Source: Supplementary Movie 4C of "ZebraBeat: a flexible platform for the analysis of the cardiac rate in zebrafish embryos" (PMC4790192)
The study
The authors build software that measures heart rate in living zebrafish embryos from fluorescence image sequences, using either the changing area of a heart chamber or the changing amount of blood cells in it. They test it on embryos of different ages, drug-treated embryos, gene knockdowns and a mutant.

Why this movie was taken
It documents the mutant used in the study, nemo (s838), found in a chemical (ENU) mutagenesis screen. The embryo is 48 hours post-fertilisation and carries Tg(gata1:DsRED), which labels red blood cells red, and Tg(kdrl:GFP), which labels endothelial and endocardial cells green. This file shows a single panel with only red signal on a dark background; companion files show bright-field and fluorescence views. No structure is labelled in the frames. Embryos in the study were anaesthetised for imaging. The microscope, frame interval and scale are not stated for this movie, and many frames are repeats.

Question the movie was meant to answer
Where are the red blood cells in a nemo mutant embryo, and how, if at all, do they move over time?

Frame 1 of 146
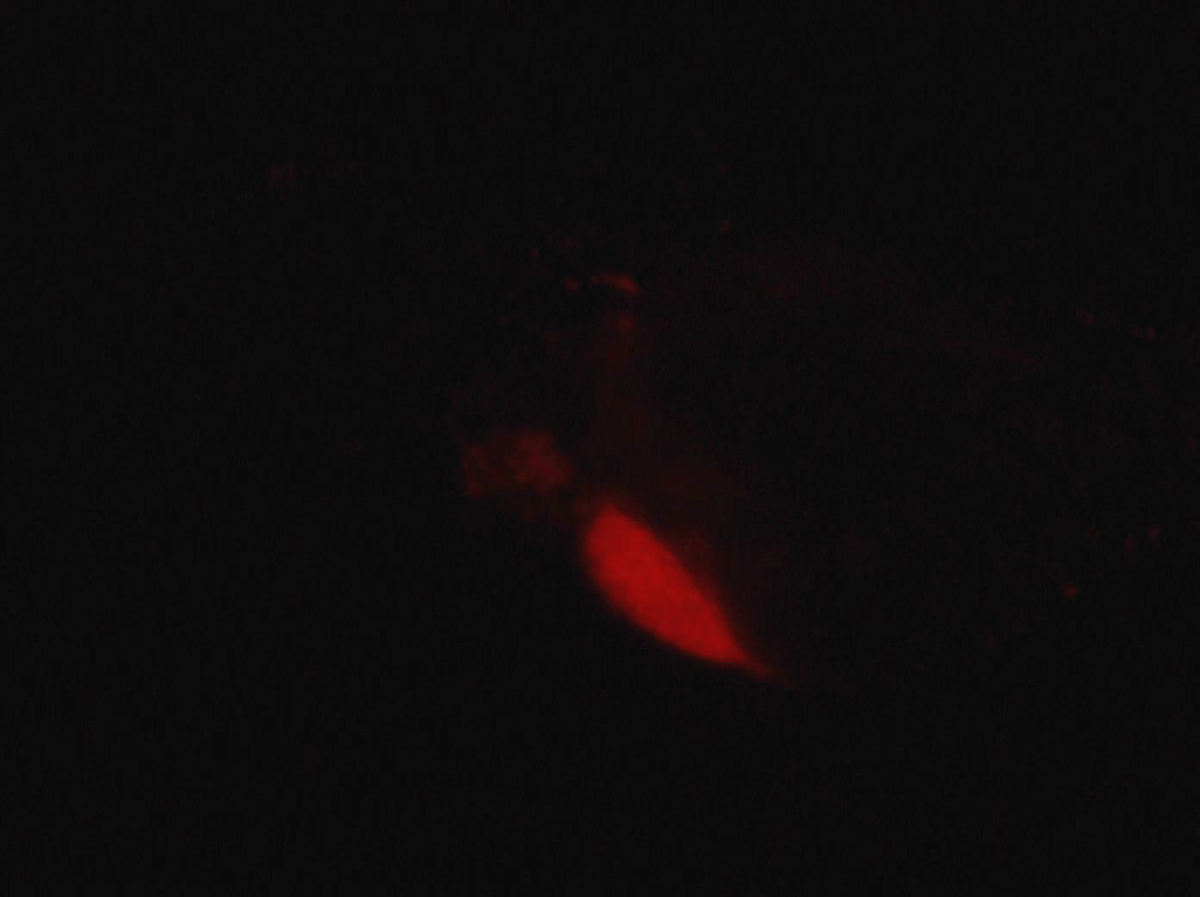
In a 48-hour zebrafish embryo, blood normally runs a closed circuit: erythrocytes drain over the yolk into the sinus venosus, the atrium fills and contracts, and blood passes through the atrioventricular canal to the ventricle, which ejects it into the aortic arches, head and trunk. Pacemaker cells at the inflow start each beat, and an embryo of this age can develop without circulation because oxygen reaches it by diffusion (PMC7969590). The gata1:DsRED erythrocytes therefore act as tracers: a pumping chamber should make their signal rise and fall, and perfused vessels should fill with them. The movie asks whether this still happens in the nemo mutant.

Here the erythrocytes are distributed very unevenly. Most are packed into one dense, tapered pool, too crowded to resolve single cells, while a much smaller group lies beside its blunt end. The study's companion views of a nemo mutant in the same pose place the pool over the front of the yolk, outside the heart, and the small group within the kdrl:GFP-labelled heart. The authors describe the accumulation as lying in the inflow-tract region, which fits. A short arc behind the ear and scattered spots mark little else, so few labelled cells occupy the vessels in view. Weak output or blocked flow could produce this pooling, but one frame cannot show whether the heart beats.

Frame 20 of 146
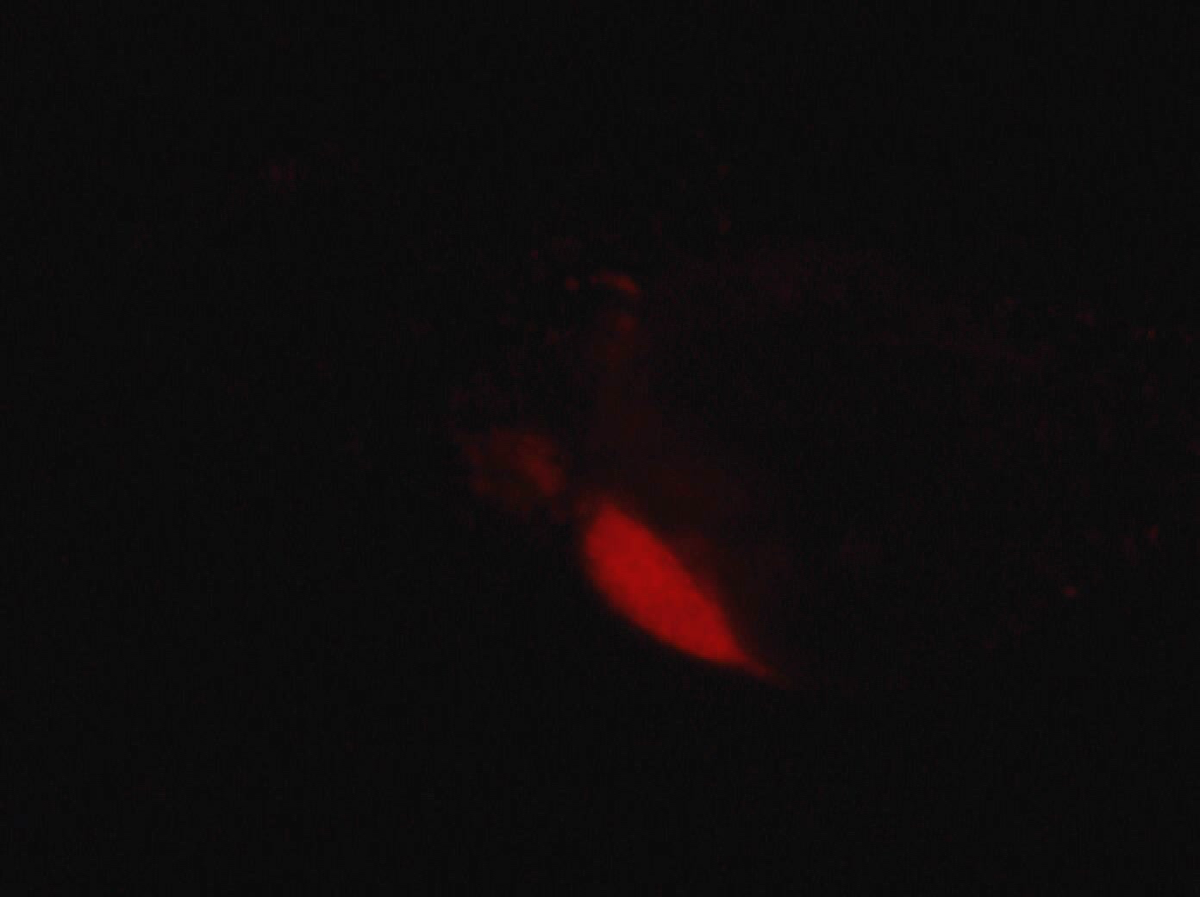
The heart in this mutant is probably beating, but without moving much blood. The small erythrocyte group beside the pool's blunt end is rearranged repeatedly: it is broad at first, more compact and about a quarter dimmer by frame 7, broad again, and now tilted with its brightest cells on the side facing the pool. This back-and-forth fits a few cells being squeezed and released in a contracting chamber, though a neighbouring part of the heart could also push them passively.

The dense pool is nearly constant but not rigid: it spreads by about 5% of its area when the heart's group is most compact, then shrinks back as the group broadens. The arc and scattered cells stay in place, so the embryo has not shifted. Blood at the venous inflow therefore seems coupled to the heartbeat, either because a few cells are pushed back into it during the squeeze or because the moving heart deforms it. Weak contraction, obstruction or backflow could each explain why so little leaves, and the unknown frame interval prevents a rate estimate.

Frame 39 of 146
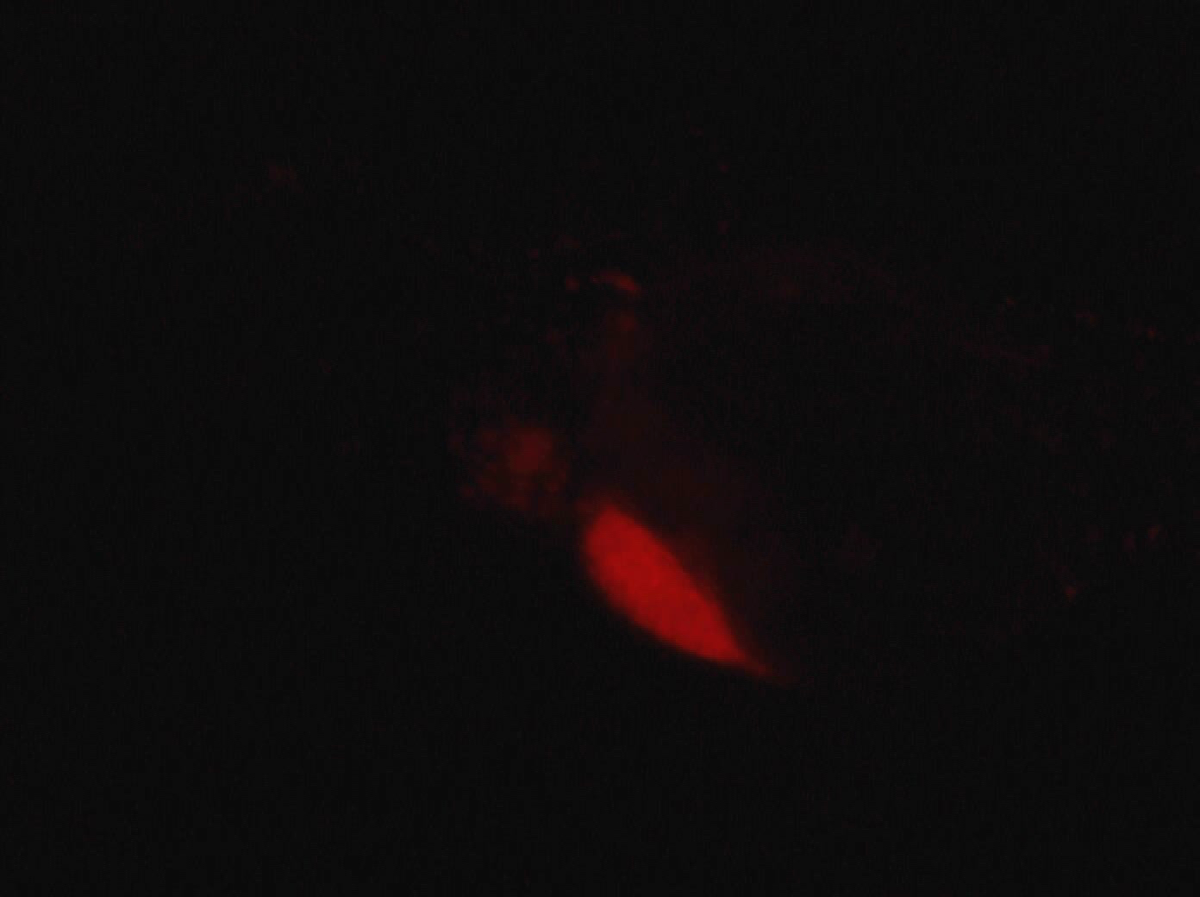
The heart still seems to stir the same few erythrocytes without sending them onward. The small group changes internally while staying in roughly the same place: its cells spread more evenly by frame 26, look clumped at 33, draw into a slanted cluster reaching toward the pool around 35, and by 39 form a compact cluster within a looser, grainy set. Rearrangement inside a small space fits cells churned in a sparsely filled chamber, probably by repeated wall contractions. Passive shaking by a neighbouring beating chamber remains possible, because the wall is unlabelled here.

The group dims by roughly a sixth at 35 and recovers by 39, while the pool widens by only 1 to 2% and narrows again. The arc stays put and no cell can be followed into or out of the pool, so I see no sustained forward flow. The to-and-fro pairing between heart and pool continues, only more gently. The nearly empty vessels make stagnation likely, although plasma could still move unseen, since only erythrocytes carry DsRED.

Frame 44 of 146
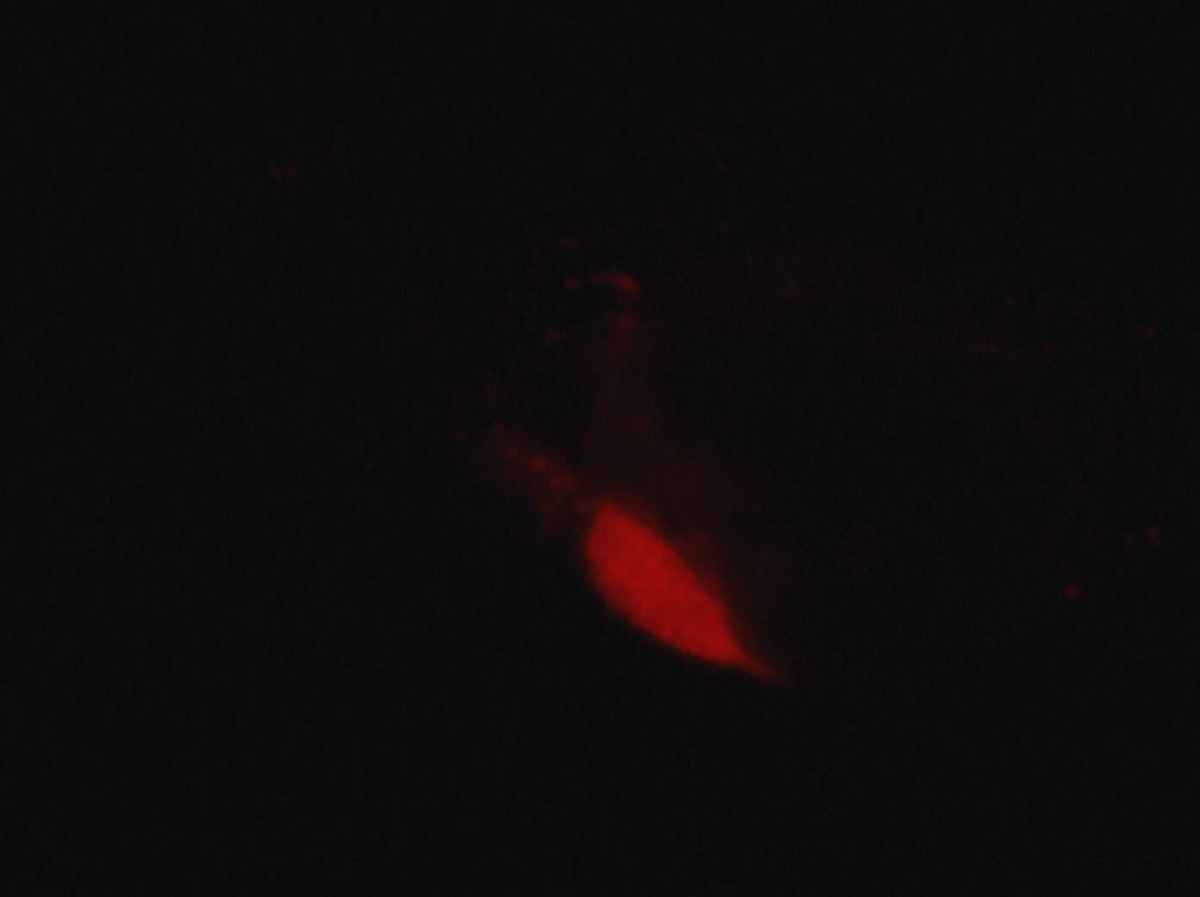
The heart chamber has probably contracted strongly, and the blood waiting at the inflow swells as it does so. At frame 39 the cells form a rounded, grainy set with a compact cluster; by 44 they lie in a narrow oblique band whose near end almost meets the pool's blunt end, and the group has lost nearly half its signal. Over the same step the pool spreads by about 8% of its area, mostly on its yolk-facing side. The arc and scattered cells keep their place and brightness, so neither a shift of the embryo nor a change of exposure explains this.

The band roughly continues the pool's long axis, which suggests a chamber joined to the venous inflow. The signal the pool region gains is about as large as the signal the heart's group loses, which is what backflow through an inlet that does not seal would give. I cannot follow single cells across, so the contracting heart might instead tug on or flatten the soft pool while its own cells leave focus. No downstream vessel fills, so the squeeze yields no visible forward output.

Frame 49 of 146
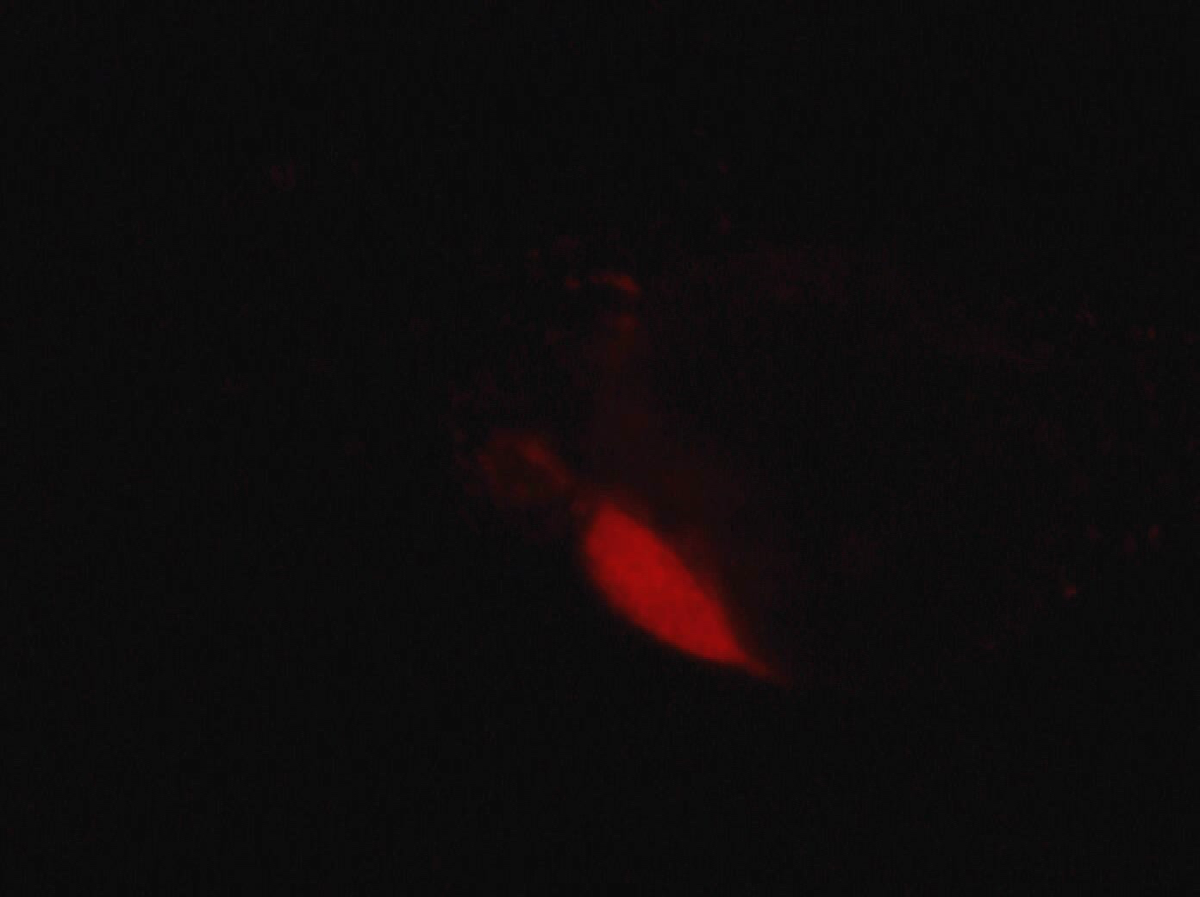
The chamber beside the blood pool has probably begun to relax and widen again, which supports reading the narrow band at frame 44 as a squeeze. Its few erythrocytes now outline a rounded space with a dim centre, and the strongest signal is a streak along one side. Cells spread near the wall around a core with few cells would give this pattern, and the space could have refilled partly with unlabelled plasma. The separate grains have merged into a smooth streak, perhaps because cells slid along the wall during the exposure, although a change of focus could do the same.

A faint neck still reaches toward the pool's blunt end, consistent with a connection to the venous inflow. As the heart's group regains about a third of its signal, the pool gives up roughly half of the area it gained at 44; the arc is unchanged. The opposite changes fit a few cells being drawn back from the inflow, or a pool that recoils when the heart stops pulling on it. No discrete bolus can be followed through the neck, so the exchange is inferred from the two signals only.

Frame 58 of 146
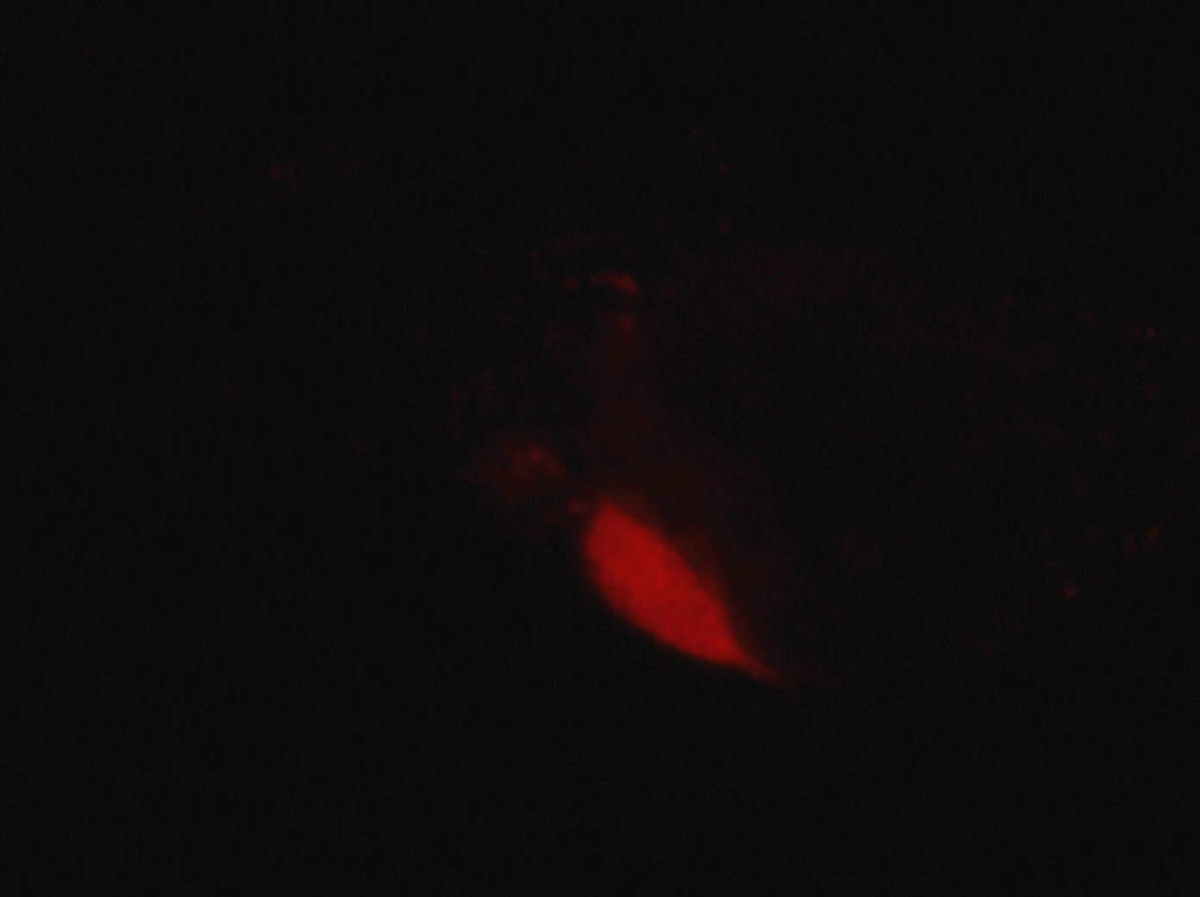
The heart probably fills a little more and then contracts strongly again. By frame 53 its few erythrocytes form a slanted streak on the side facing the pool, with one small clump opposite. By 58 they have shrunk to a small, dim patch with its brightest cells near the pool side, about a third of the signal seen at 53 is gone, and the dim centre of frame 49 has vanished. The cells are therefore not stuck to the wall, and the ring was a passing arrangement.

The pool swells as the group shrinks, by about 4% between 53 and 58, and again mainly toward the yolk, so it is as wide here as during the squeeze at 44. A small spot of erythrocytes sits at its blunt end, with a dark gap between it and the group. Repeating the same pairing makes chance unlikely: contraction either returns some cells to the inflow or deforms the pool mechanically. I cannot trace the spot into the chamber or back into the pool, and the arc is unchanged, so there is still no visible forward transport.

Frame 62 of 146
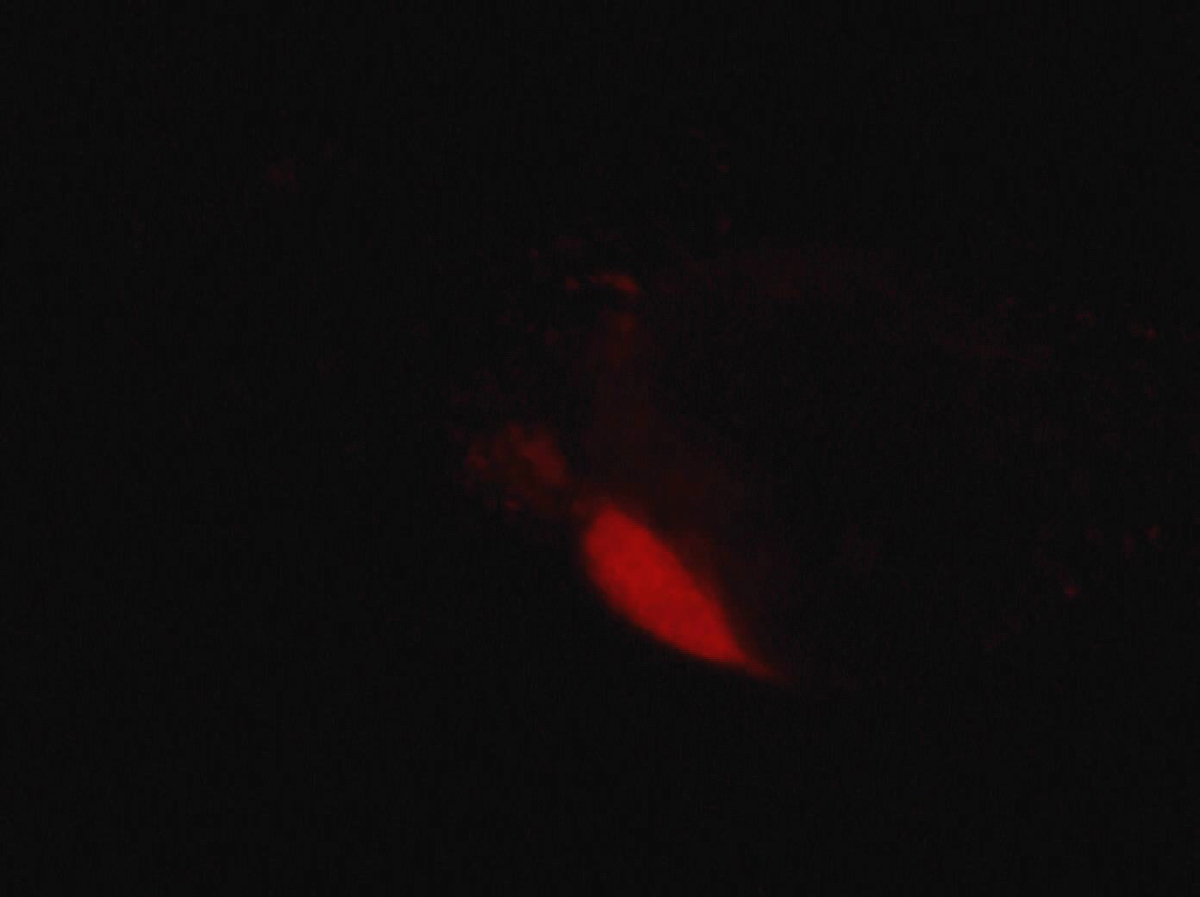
The chamber has probably relaxed and widened again, letting its few erythrocytes spread out. At frame 58 they formed a compact, blurred patch; by 62 they occupy a broader space, with a dense band on the side facing the pool and separate small clumps on the headward and ventral sides. Clumps at opposite edges suggest that the space itself has opened, since simple mixing would not need to move cells out to the margins. This return to a wide state after the squeezed ones at 44 and 58 fits repeated contraction and relaxation, although the unlabelled wall still cannot be seen.

The group is also about half again as bright, and the pool shrinks by about 5% in the same step, most clearly along its yolk-facing edge. Cells entering from the inflow would produce both changes. Cells coming into focus as the chamber opens, while the pool recoils, could also do so. The small spot at the pool's mouth is fainter yet still there, so I cannot say that its cells were drawn in. The arc holds steady, and nothing appears downstream.

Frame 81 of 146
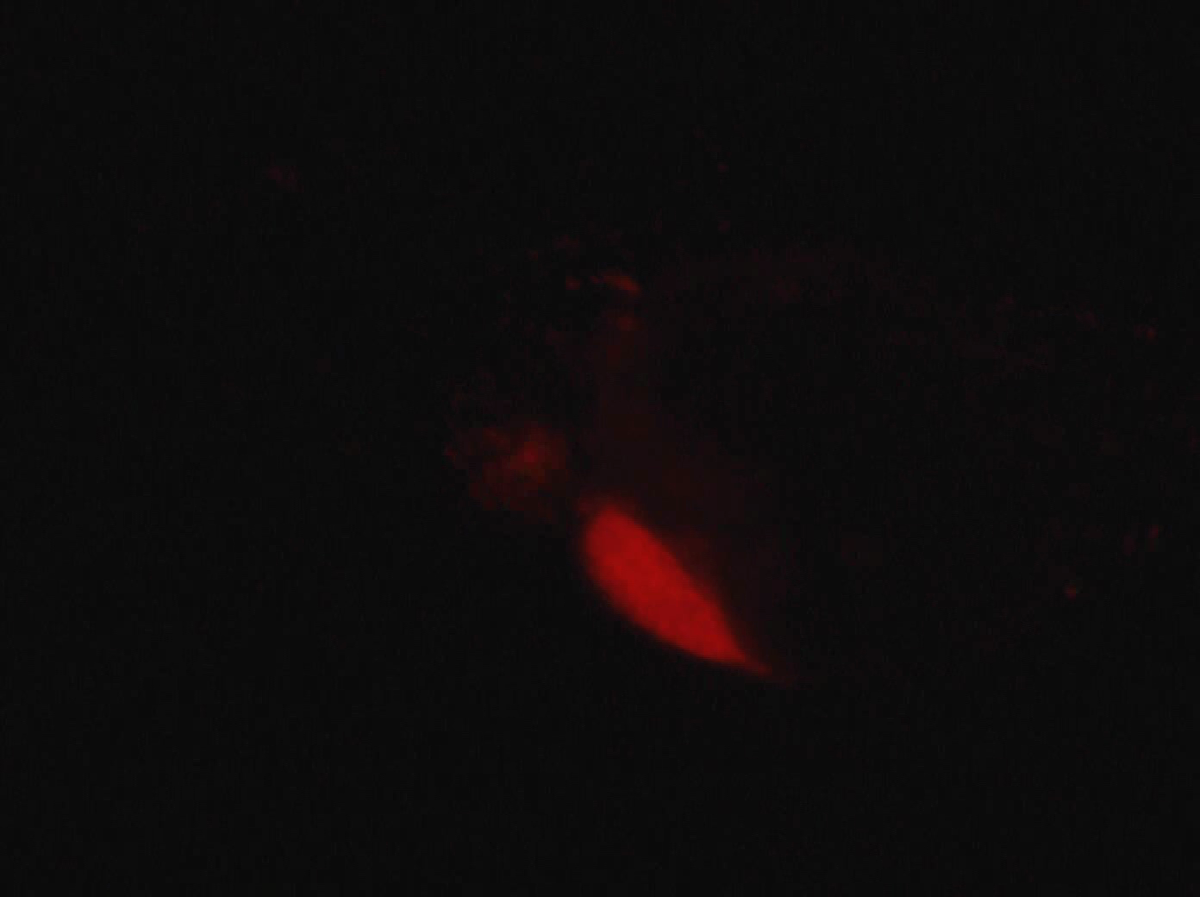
The heart chamber probably goes through another squeeze and release, and this time a few erythrocytes appear to slosh back toward the venous inflow. The cells fill a broad, rounded space at frame 68, are flattened into a narrow, dimmer band by 75, and are spread out again by 78 and 81. When the band is narrowest, a small clump sits in the gap beside the pool's blunt end, and it is gone once the group widens. The pool is about 2% larger at that moment and returns to its earlier size as the group spreads. Cells had also approached the pool during the squeeze at 44, so the timing fits regurgitation during contraction and return during relaxation, as would happen if the inlet does not seal. I cannot trace the clump, which may simply have passed through focus.

A single spot at the group's far edge at 78 does not travel onward. The arc is unchanged, so what little motion there is looks to-and-fro, with no visible net output. Weak contraction or a blocked outflow could both produce this.

